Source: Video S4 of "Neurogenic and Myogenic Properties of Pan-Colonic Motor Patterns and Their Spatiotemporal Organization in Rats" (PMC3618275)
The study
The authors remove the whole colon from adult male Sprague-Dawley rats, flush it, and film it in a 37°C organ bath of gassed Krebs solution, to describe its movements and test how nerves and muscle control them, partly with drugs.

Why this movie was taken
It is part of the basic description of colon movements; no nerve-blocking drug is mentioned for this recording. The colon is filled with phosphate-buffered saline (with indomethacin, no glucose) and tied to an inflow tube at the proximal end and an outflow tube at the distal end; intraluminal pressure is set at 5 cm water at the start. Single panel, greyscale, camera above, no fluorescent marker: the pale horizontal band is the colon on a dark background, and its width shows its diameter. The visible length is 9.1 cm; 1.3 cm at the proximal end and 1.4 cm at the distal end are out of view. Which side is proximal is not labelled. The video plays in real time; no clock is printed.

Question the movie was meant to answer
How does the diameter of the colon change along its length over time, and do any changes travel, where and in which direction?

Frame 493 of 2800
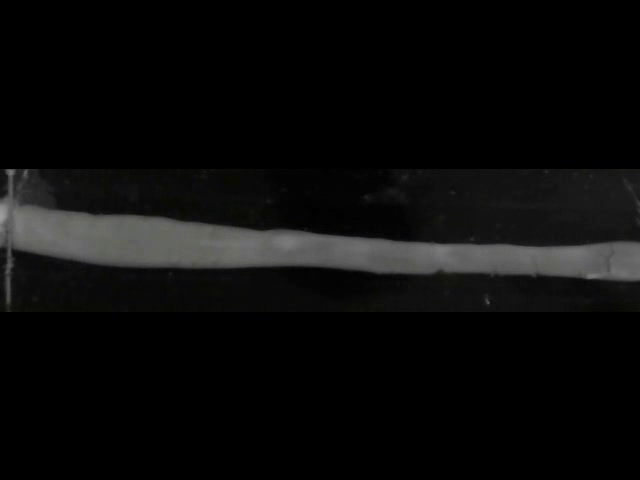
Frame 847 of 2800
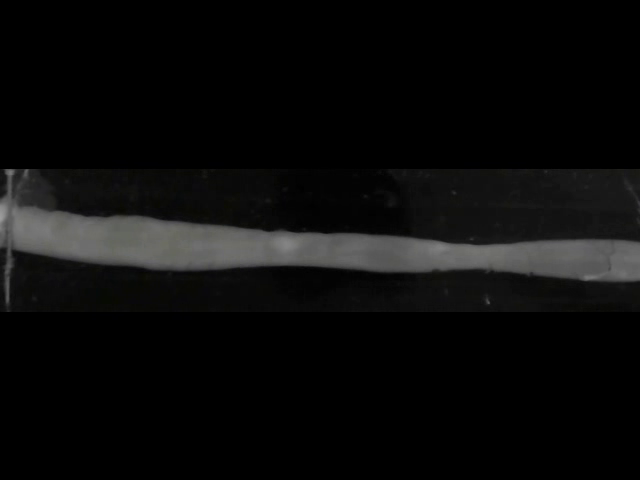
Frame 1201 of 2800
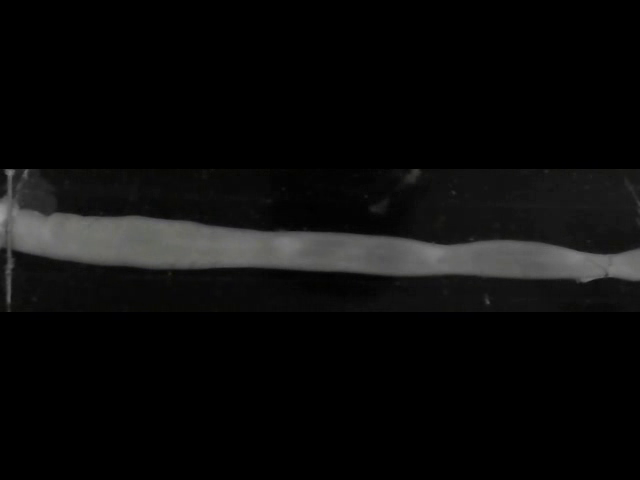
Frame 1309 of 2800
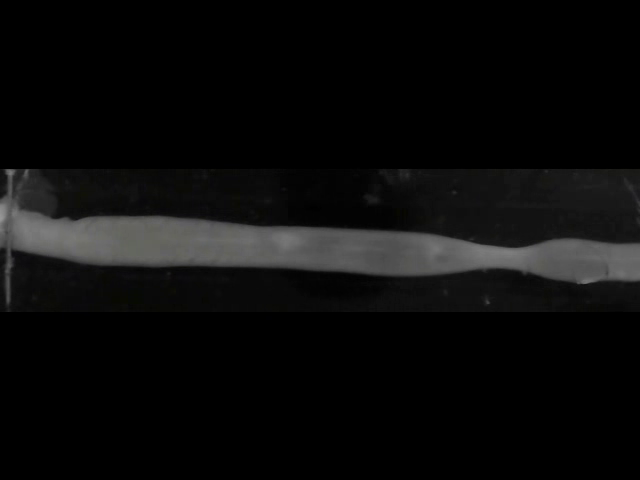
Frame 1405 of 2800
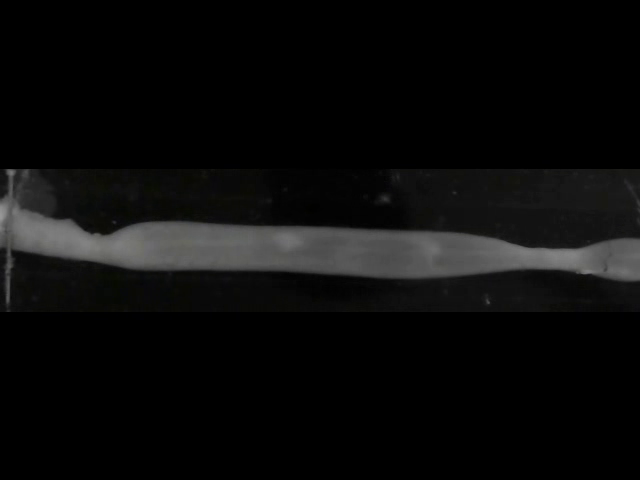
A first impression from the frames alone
A faint slow narrowing in the tie-side half comes before each of two rings that form several centimetres farther on. Seen: a shallow step in diameter sits on the tie side of mid-colon at 640-719, drifts away from the tie, and is followed by a ring at the dark spot by 799. A similar step appears at almost the same place at 1039-1119, and the next ring forms by 1199. The two systems therefore repeat at about the same interval. Inference: the short rings may be the strong visible part of a wave that starts in the tie-side half and crosses mid-colon almost without force, so a 'local' ring would actually be a conducted event. Only two pairs are available, and no clear precursor shows before the 2617 ring.

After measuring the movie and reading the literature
Faint upstream narrowings precede two of five rings
In one rat colon, two of five distal ring contractions follow a faint narrowing drifting down the near half, but the timing across the gap differs between the two, so whether the narrowing sets off the ring is untested.

Whether the faint narrowing causes the ring is untested: there is no cut, local nerve block or long lag record, and the one statistical test available, with two cycles, was not significant (p=0.35).

What is seen is real. A diameter map of every decoded frame shows two shallow dips, 2-5 pixels deep against 0.3 pixels of noise, drifting away from the tie, which matching to the labelled Fig 1d shows is the proximal side. The first reaches x=210 at frame 651 and x=300 at 801; the second at 1056 and 1111. Rings peak at x=450 at 816 and 1236. Sliding of the gut is too small to produce the dips.

The pairing holds for 2 of 5 rings in this movie. One ring follows a strong upstream contraction, one has no lead, and one has only a 1-pixel dip starting beyond mid-colon. In Video S1, 0 of 2 far-distal rings has a lead.

A hidden conducted wave is possible but not shown. For it: in both pairs the ring closes after the faint wave whatever landmark is used, lags from x=210 are similar (165 and 180 frames), and the second event runs forward. Against it: in the first event the gap reaches its narrowest point before x=300 does, in every bootstrap, and the half-closing lag from x=300 to the ring is about 50 frames in one event and 120 in the other. The reversal concerns troughs, not first closing, so it weakens conduction without excluding it. The same method follows the strong long-distance contraction steadily from x=150 to x=555.

The paper's Fig 1d plots both faint bands and both rings. By eye, other mid-colon bands sometimes join distal bands and sometimes fade, and some distal bands begin alone. The text says these complexes, RPMCs, start from mid or distal colon; the faint waves travel about 5 cm/min, within its RPMC range, on an inferred time base. The faint bands and their lag are not discussed.

I favour, at about 50%, two zones in this colon starting RPMCs at a similar pace with loose, variable coupling. A conducted weak wave gets about 30% and chance phase 15%. Rat work already recognises several starting regions, and mouse work shows distal nerve input ahead of the contraction. What remains is a timing detail from two pairs of a plotted pattern.

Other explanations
1. One wave conducted across mid-colon with little force (first reader), about 30%. For: ring after faint wave in 2 of 2 events; similar lag from x=210; a 1-2 px dip in the gap; event 2 forward; some continuous bands in Fig 1d. Against: event 1 gap troughs come before x=300, including in every bootstrap; unequal lag from x=300; 1 of 5 rings without any lead and 1 with a lead only from x=330; 0 of 2 S1 rings led. The trough reversal could instead reflect longer-lasting closure at x=300, so it does not exclude conduction. Positive control: the LDC's half-closing time increases steadily from x=150 (1456) to x=555 (1781), so the method recovers a conducted wave (the x=600 value, 1406, picked up the earlier ring).

2. Chance phase of two unlinked rhythms, about 15%. For: n=2, p=0.35. Against: lags from x=210 differ by only 15 frames; Fig 1d has joined bands.

3. Passive fluid or pressure change, about 4% for the dips; probably contributes to the nearly simultaneous 1-2 px change at x=330-405, and pre-LDC widening distorts the end of event 2. Against: the dips travel.

4. Sliding or threshold artefact, about 1%: measured sliding is too small.

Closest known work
Nearest: the source PMC3618275 (opened). Same: bands plotted in Fig 1d, RPMC origin in mid or distal colon stated. Left over: only the measured timing of two pairs and the ring count.

PMC11101669 (opened, passages): same group, rat; RPMCs start in proximal, mid or distal colon. No pairing of weak waves with distal rings.

PMC8355373 (opened, passages): mouse; distal muscle receives synchronous nerve input long before the contraction arrives. Similar idea of hidden distal signalling; electrical recording, no faint precursor.

PMC5266733 (opened, passages): rat, four force sites; coordinated versus proximal-only contractions. No continuous map.

PMC7040375 (opened, passages): mouse motor complexes triggered by proximal activity. Different species.

PMC4740389 (abstract opening only, not opened): weakly coupled oscillator model, small intestine.

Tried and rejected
Rejected on rechecking: my earlier claim that ring 1 was already closing before the faint wave reached mid-colon. The ring proper (x=440-460) follows x=285-315 at every landmark; only the gap trough order is reversed. Also narrowed: 'two later rings with no lead' is one with none and one with a weak lead from x=330.

Artefacts: identical consecutive frames, sliding and noise do not explain the dips. Cross-correlation not significant. Detrending shifts event 2 gap troughs by 25-40 frames, so gap timing is soft. Fig 1d could not be digitised (not on disk); its band matching is by eye and not counted.

